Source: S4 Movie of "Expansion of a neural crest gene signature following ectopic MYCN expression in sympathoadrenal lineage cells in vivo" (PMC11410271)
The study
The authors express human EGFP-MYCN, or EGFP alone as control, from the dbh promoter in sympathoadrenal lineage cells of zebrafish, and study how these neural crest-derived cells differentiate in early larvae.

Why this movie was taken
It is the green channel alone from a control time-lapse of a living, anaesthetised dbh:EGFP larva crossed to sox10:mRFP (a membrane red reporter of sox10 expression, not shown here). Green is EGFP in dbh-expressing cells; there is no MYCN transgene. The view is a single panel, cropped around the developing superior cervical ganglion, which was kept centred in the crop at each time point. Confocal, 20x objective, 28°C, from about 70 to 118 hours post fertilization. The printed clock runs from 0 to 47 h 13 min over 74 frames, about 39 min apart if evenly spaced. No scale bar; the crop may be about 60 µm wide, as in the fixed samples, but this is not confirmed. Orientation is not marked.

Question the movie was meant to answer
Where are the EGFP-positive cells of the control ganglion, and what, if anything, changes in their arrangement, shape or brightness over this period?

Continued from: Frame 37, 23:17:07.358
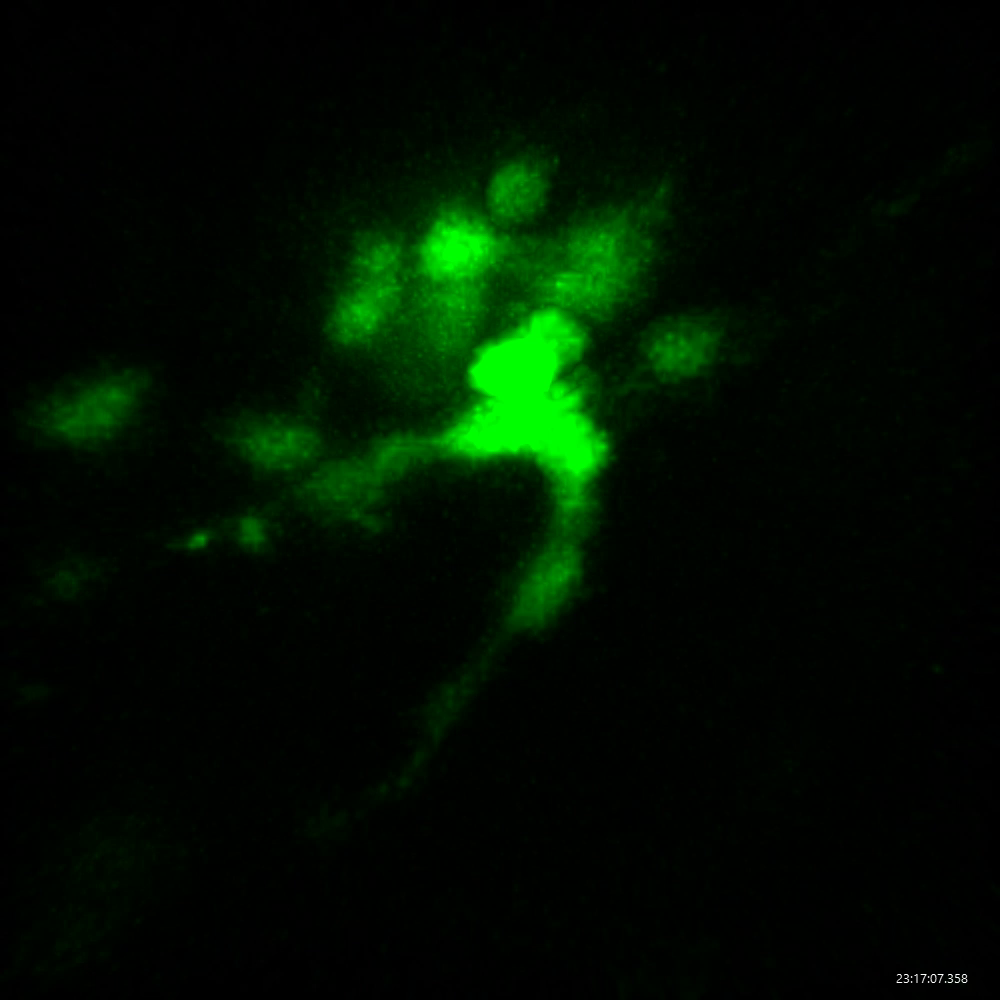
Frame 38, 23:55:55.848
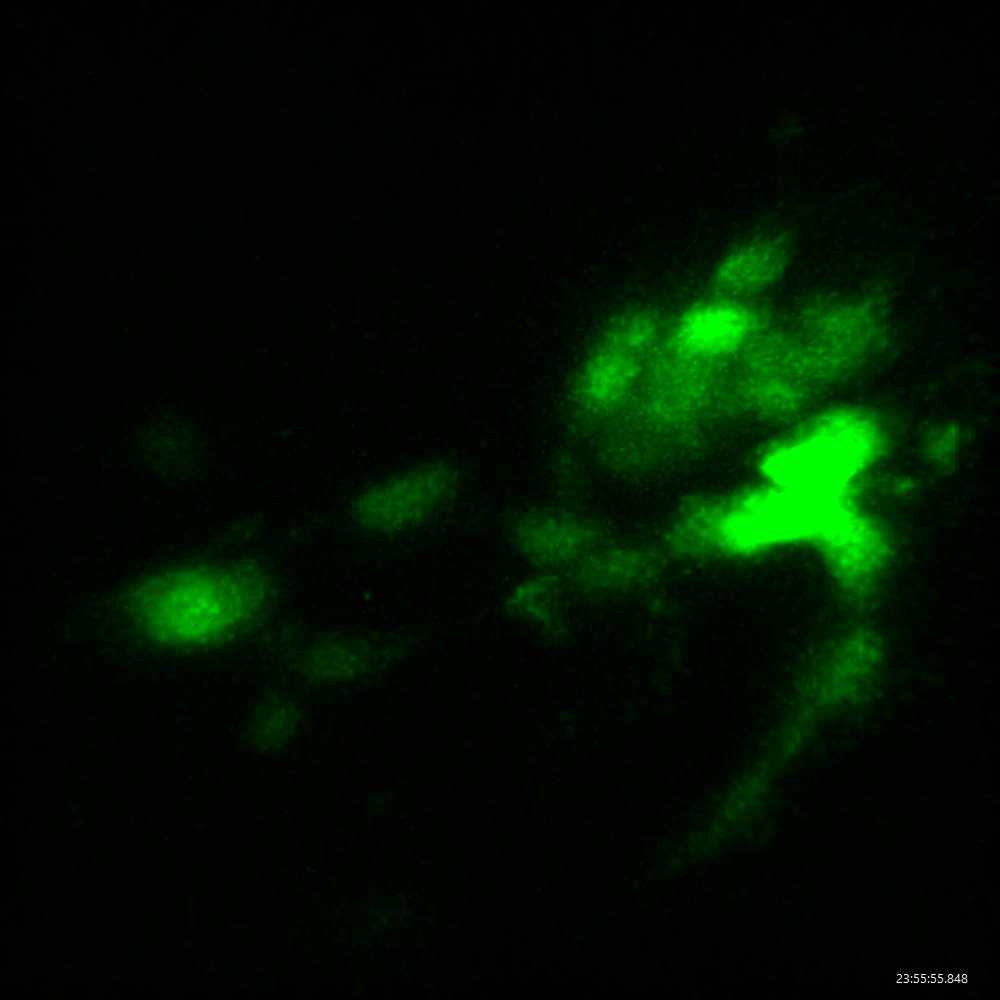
The ganglion keeps its strong EGFP and cell arrangement, and most of the displacement comes from re-centring of the view. The core and chain cells seem to shift farther than the upper cluster, but in the wider view of this larva the core, upper cells, chain end, arm and isolated cell keep their relative positions to within about 1 µm. The layers therefore do not slide past one another in this step. The bright oval at the chain end was beyond the view before, so its appearance is not recruitment.

The branched arm's shaft swelling keeps its place relative to the core, giving no sign of a departing soma here. Its connection to the core narrows and dims, and the far fibre is fainter and visible over a shorter distance. Partial retraction is possible, but the chain-side process fades too, making a change of depth or viewing angle likelier; the earlier small gain in reach remains unproven.

The small dorsal body looks like a tapered oval instead of round, nearer the bright upper cell. The new viewing angle can account for that; no daughters are visible. The oval and spindle still blend into one saturated mass.

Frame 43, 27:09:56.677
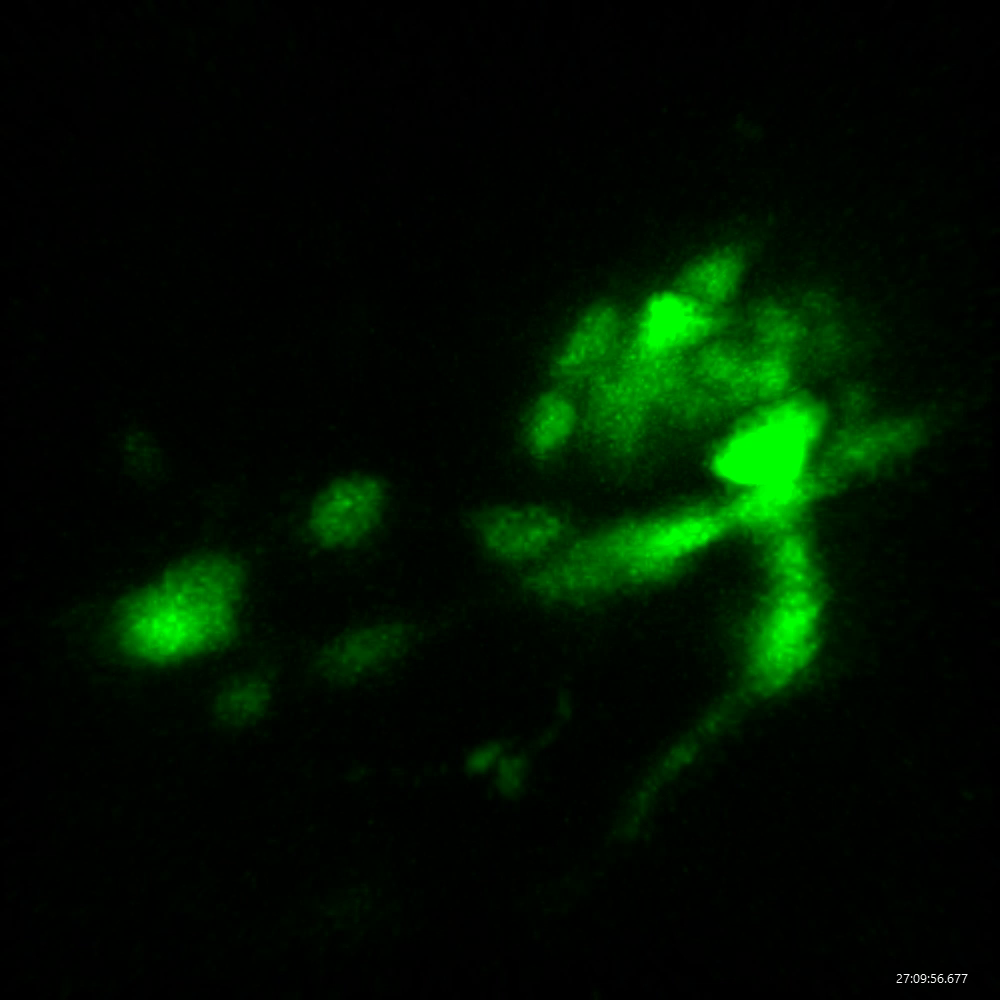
The ganglion's central mass separates into distinct cell bodies joined by narrow necks, while EGFP expression holds. The blunt lobe facing the chain lengthens into a slender cell whose brightest part shifts away from the core, leaving a tapered link beneath the oval body.

Below it, EGFP first pools in a rounded body, then stretches into the arm. Over the last two steps its base narrows to a neck while the swelling brightens sharply. A soma or bulk cytoplasm moving into the neurite would explain this order, so I dismissed a departing soma too firmly. The swelling itself moves no farther out, however, and better focus may contribute. The fibre beyond fades, then returns without net growth, pointing to a depth change rather than retraction.

A fine, beaded process forks below the ganglion, then loses much of its visible stem, suggesting neurite exploration or passage through the plane. Among the upper cells, the two joined lobes on the chain-facing side part and the lower one becomes compact. No mitotic figure is visible, so neighbours separating remains likelier than division.

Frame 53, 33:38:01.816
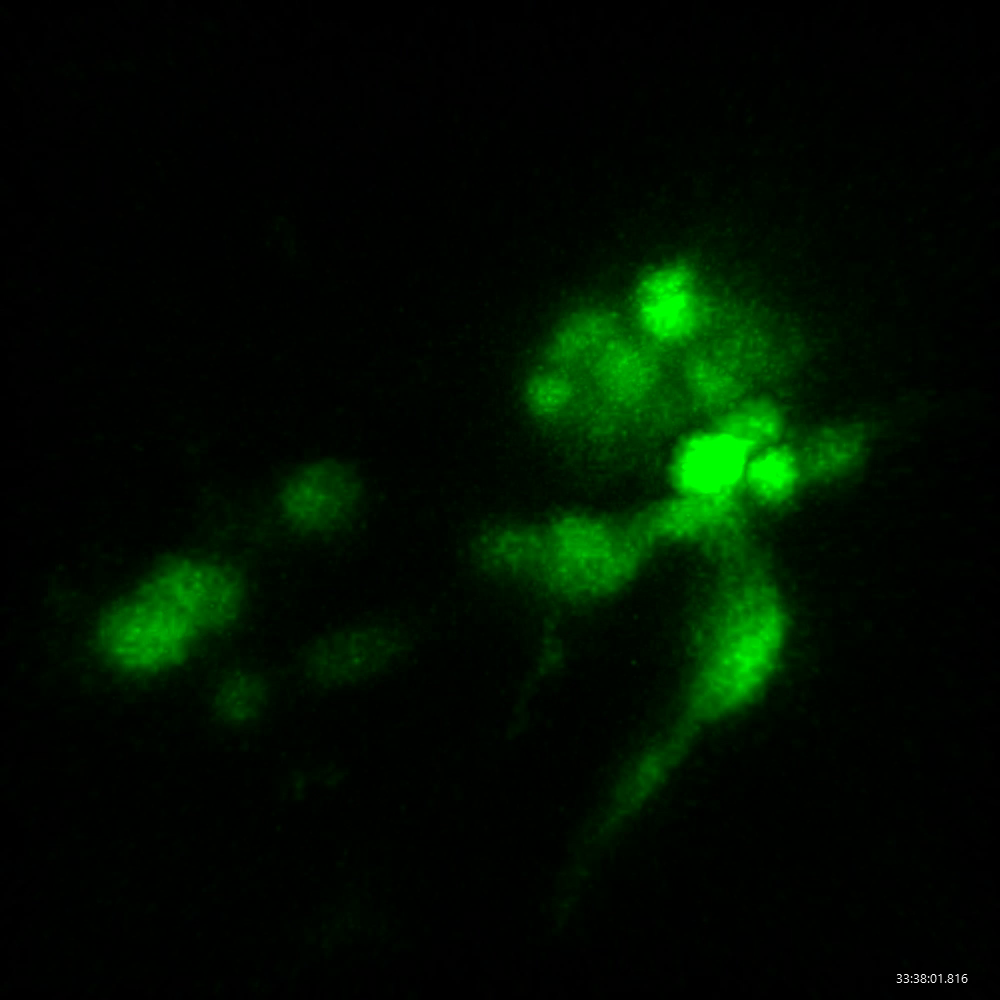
The ganglion's central cells separate further into individual bodies and stay neuron-like, with EGFP maintained. The slender chain-facing cell's brightest part slides back beneath the oval body while its outer part rounds up on a thin neck. A bright lobe then appears on the oval's opposite side and, within about two hours, becomes a small round body behind a dark cleft. A cell squeezing past beneath the oval fits this order, but saturation hides the passage. Because the oval also becomes smaller, unequal division or shedding of a fragment remains possible.

In the arm, the swelling draws away from the core early, leaving a dim neck, and stays a soma-sized spindle for over six hours. This strengthens the idea of a cell body translocating into its process. Its leading fibre gains reach mostly in the first two hours, beyond the core's shift, suggesting outgrowth then near pause.

The fine process now hangs from the chain-facing body, its likeliest parent, while its distal beads fade. The small tapered upper body merges visually with its bright partner, probably through overlap.

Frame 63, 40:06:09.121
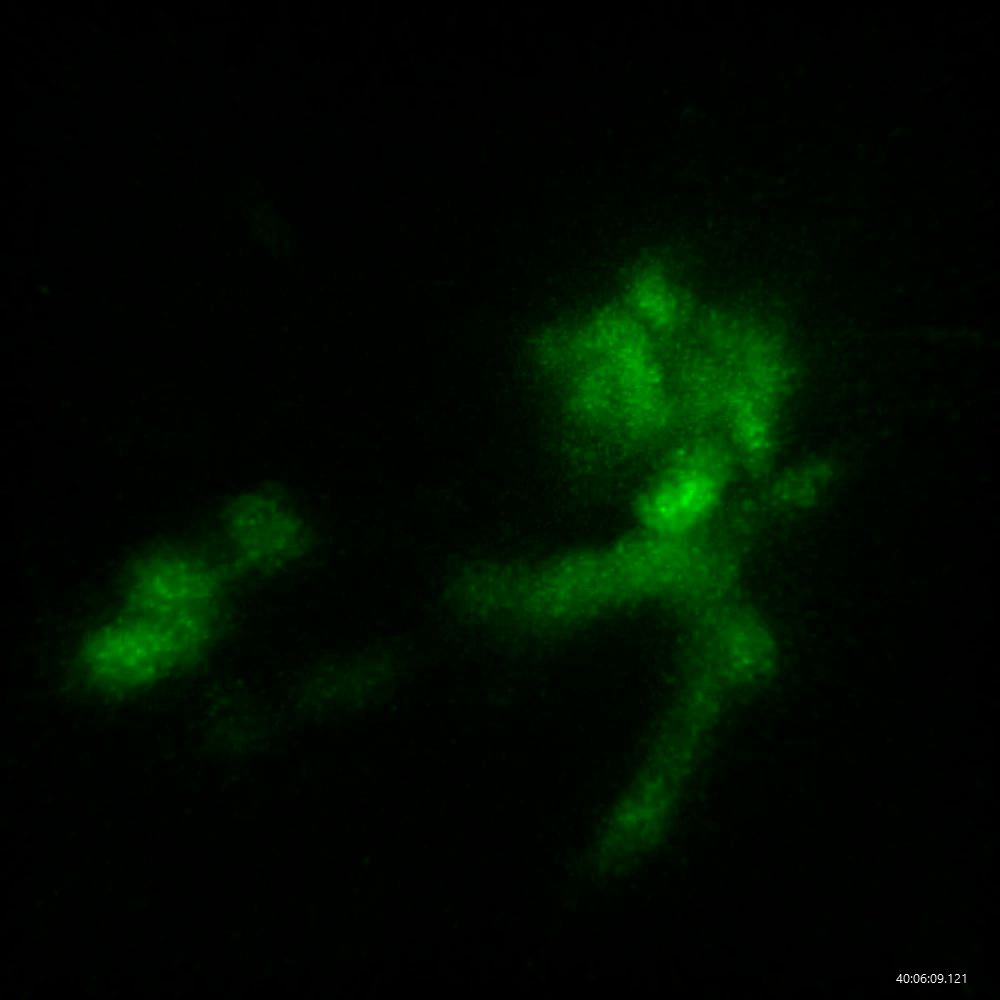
The ganglion keeps its neuron-like layout while EGFP dims gradually in almost every cell, though not equally: the core loses about 40%, the upper cells nearly 30% and the outlying group about 20%. Dbh-expressing neurons of the hindbrain also dim in the wider view over the same hours, so bleaching or a loss of light with depth explains much of this better than simultaneous loss of dbh promoter activity, since EGFP is long-lived. The core's larger loss could be greater depth or cytoplasm spreading into its processes.

In the arm, the soma-sized spindle first contracts into a rounded body near its earlier place. A thick bright segment then forms beyond it, briefly set off by a narrow gap, and finally the arm is one blunt shaft. Bulk cytoplasm moving into the neurite could explain this order, but a second cell there could too. The soma makes no clear outward progress, which weakens my reading of sustained translocation. The far tip reaches out midway, then falls short.

The chain-facing cell smooths into an even bar as its fine process fades, perhaps by retraction. The small round body beside the oval dims until it is lost, so it gives no support for division. The inner chain cell draws up to the end cell, which becomes two-lobed, but neither migration nor division is clear.

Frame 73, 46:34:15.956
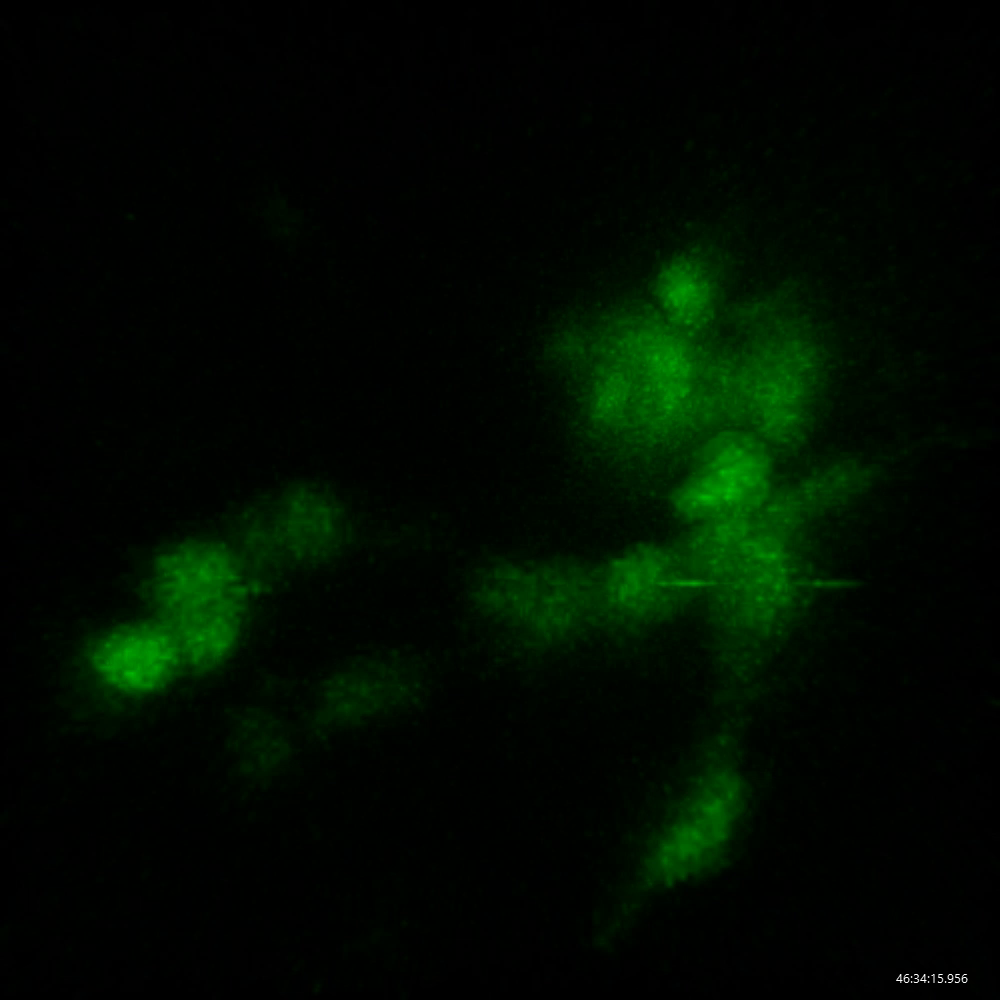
The ganglion redistributes one neuron-like cell's EGFP along the arm and holds its expression and loose layout, still with no visible division. The arm's near body draws into the core early, exposing a thin neck, while its outer part condenses into a soma-sized spindle with a fine leading fibre. The spindle ends modestly farther from the oval cell beyond the shared shift. This revives soma translocation as a possibility, but a second cell leading its own neurite fits equally well. The neck widens and narrows again, so depth also contributes.

Opposite the chain, a dim process becomes continuous with the core and extends a faint fibre. Its visible length fluctuates beforehand, so growth is unproven. The chain-facing bar develops a rounded bright part only at the end; the straight line crossing it is a scanning artefact, not a neurite.

The inner chain cell gradually regains distance from the end cell as it shifts with the core, so their earlier approach was not lasting. The end pair shows a clearer notch, which suggests packed neighbours.

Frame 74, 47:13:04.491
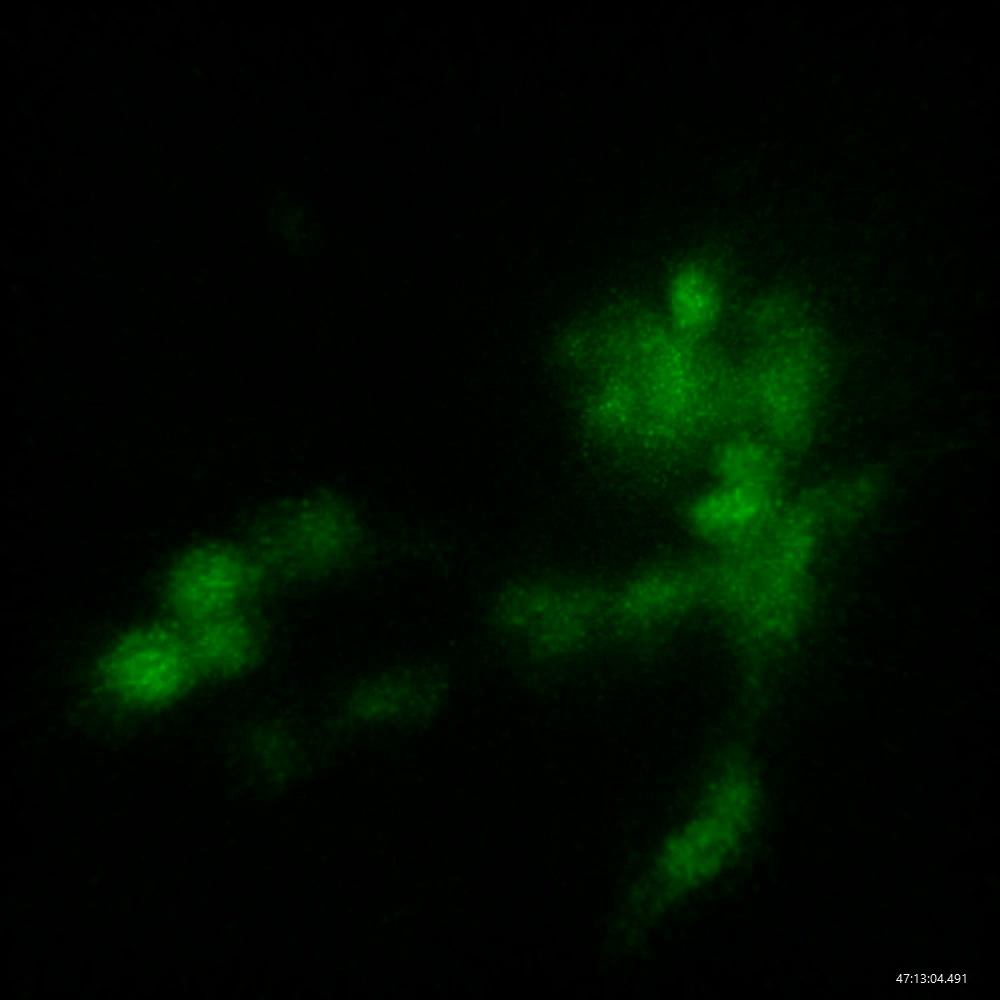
The ganglion ends the recording as a loose group of EGFP-positive, neuron-like cells, with no clear relocation over this last step. The core shifts slightly farther than the upper cells, but by no more than about 1 µm, and the spinal nerves move with the core, so this is larval movement or slight tilt rather than migration.

The oval cell gains a notch on its chain-facing side and now looks two-lobed. Its overall extent is similar, so it may be changing shape or overlapping a neighbour. Early division cannot be excluded from one frame, but no mitotic figure is visible. At the chain end, the inner lobes also separate into rounder outlines, supporting packed neighbours.

The arm's spindle reaches slightly back toward the core along its thin neck and gains no outward distance, so continued soma translocation is unsupported. The chain-facing bar's rounded bright part flattens again, so that was not a lasting change.

Across the movie, these cells largely keep their dbh-driven EGFP while drawing together along the body axis and repeatedly reshaping bodies and neurites, without a confirmed division.

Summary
The superior cervical ganglion forms as neural crest-derived cells gather and mature into noradrenergic neurons; dbh-driven EGFP marks cells in that programme. At 0:00 a few bright central cells, dimmer neighbours and an outlying pair toward the head formed a loose string along the body axis, and some already bore neurites. Between about 2 and 6.5 h, the outlying chain's leading cell moved about 26 µm toward the core, and between about 5 and 16 h the group condensed, its axial spread falling by roughly 40% while the flanking spinal nerves kept a spacing of about 62 µm. Tilt therefore explains only single steps of the gathering. From 15 to 24 h, central cells aligned side by side while an arm below the core shortened, widened, branched and became one leading neurite, and a small dim body emerged at the dorsal edge. From 24 to 34 h, the central mass resolved into bodies joined by thin necks, and a soma-sized spindle formed in the arm. EGFP dimmed from about 27 h on, in the ganglion and in dbh cells elsewhere, so bleaching or depth probably contributes. At 47:13 the upper cells and core lay close together, apart from the outlying group. I confirmed no division.

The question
The movie answers this partly. EGFP-positive cells occupy a bright core, an adjacent upper cluster and a separate outlying group, with processes extending from the core (0:00, 23:55 and 47:13). Arrangement changes from strung-out bodies to a shorter, taller cluster (5:10 to 16:10), and this condensation is real, since it holds against the spinal nerves; the outlying end cells never join it. Cells change between round, spindle and process-bearing shapes; the arm shows this best (16:49, 23:55, 47:13). The brightest bodies are saturated from the first frame, most widely at about 15 to 19 h, and no longer by about 38 h. Saturation, depth and bleaching prevent reading brightness as promoter activity. Some cells at the borders appear or vanish only because the isolated volume cuts them off. Cell number, lineage and sox10 loss cannot be judged.

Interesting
A soma-sized spindle repeatedly forms in the arm beyond a thin neck (27–34 h and 46–47 h). A neuron may move its soma into its own neurite, or a second cell may occupy the arm. My confidence is low to moderate. Sparse membrane and nuclear labelling in full z-stacks would distinguish them.

The arm beneath the core shortens, becomes broad and spiky, then resolves into thinner branches (about 16–18 h), suggesting exploratory pauses before neurites consolidate. I am moderately confident in the shape changes but less so in the mechanism. Imaging every few minutes with an F-actin reporter, plus a microtubule-tip reporter, could test this.

The outlying chain's leading cell approaches the core at about 6 µm per hour while the end cell stays behind (2–6.5 h), then slows as it meets its neighbours, suggesting late recruitment into the ganglion. I am fairly confident in the movement, because the spinal nerves give a fixed reference, but not in its cause. Photoconverting that cell and tracking it would confirm its identity; blocking chemokine signalling could then test guidance.

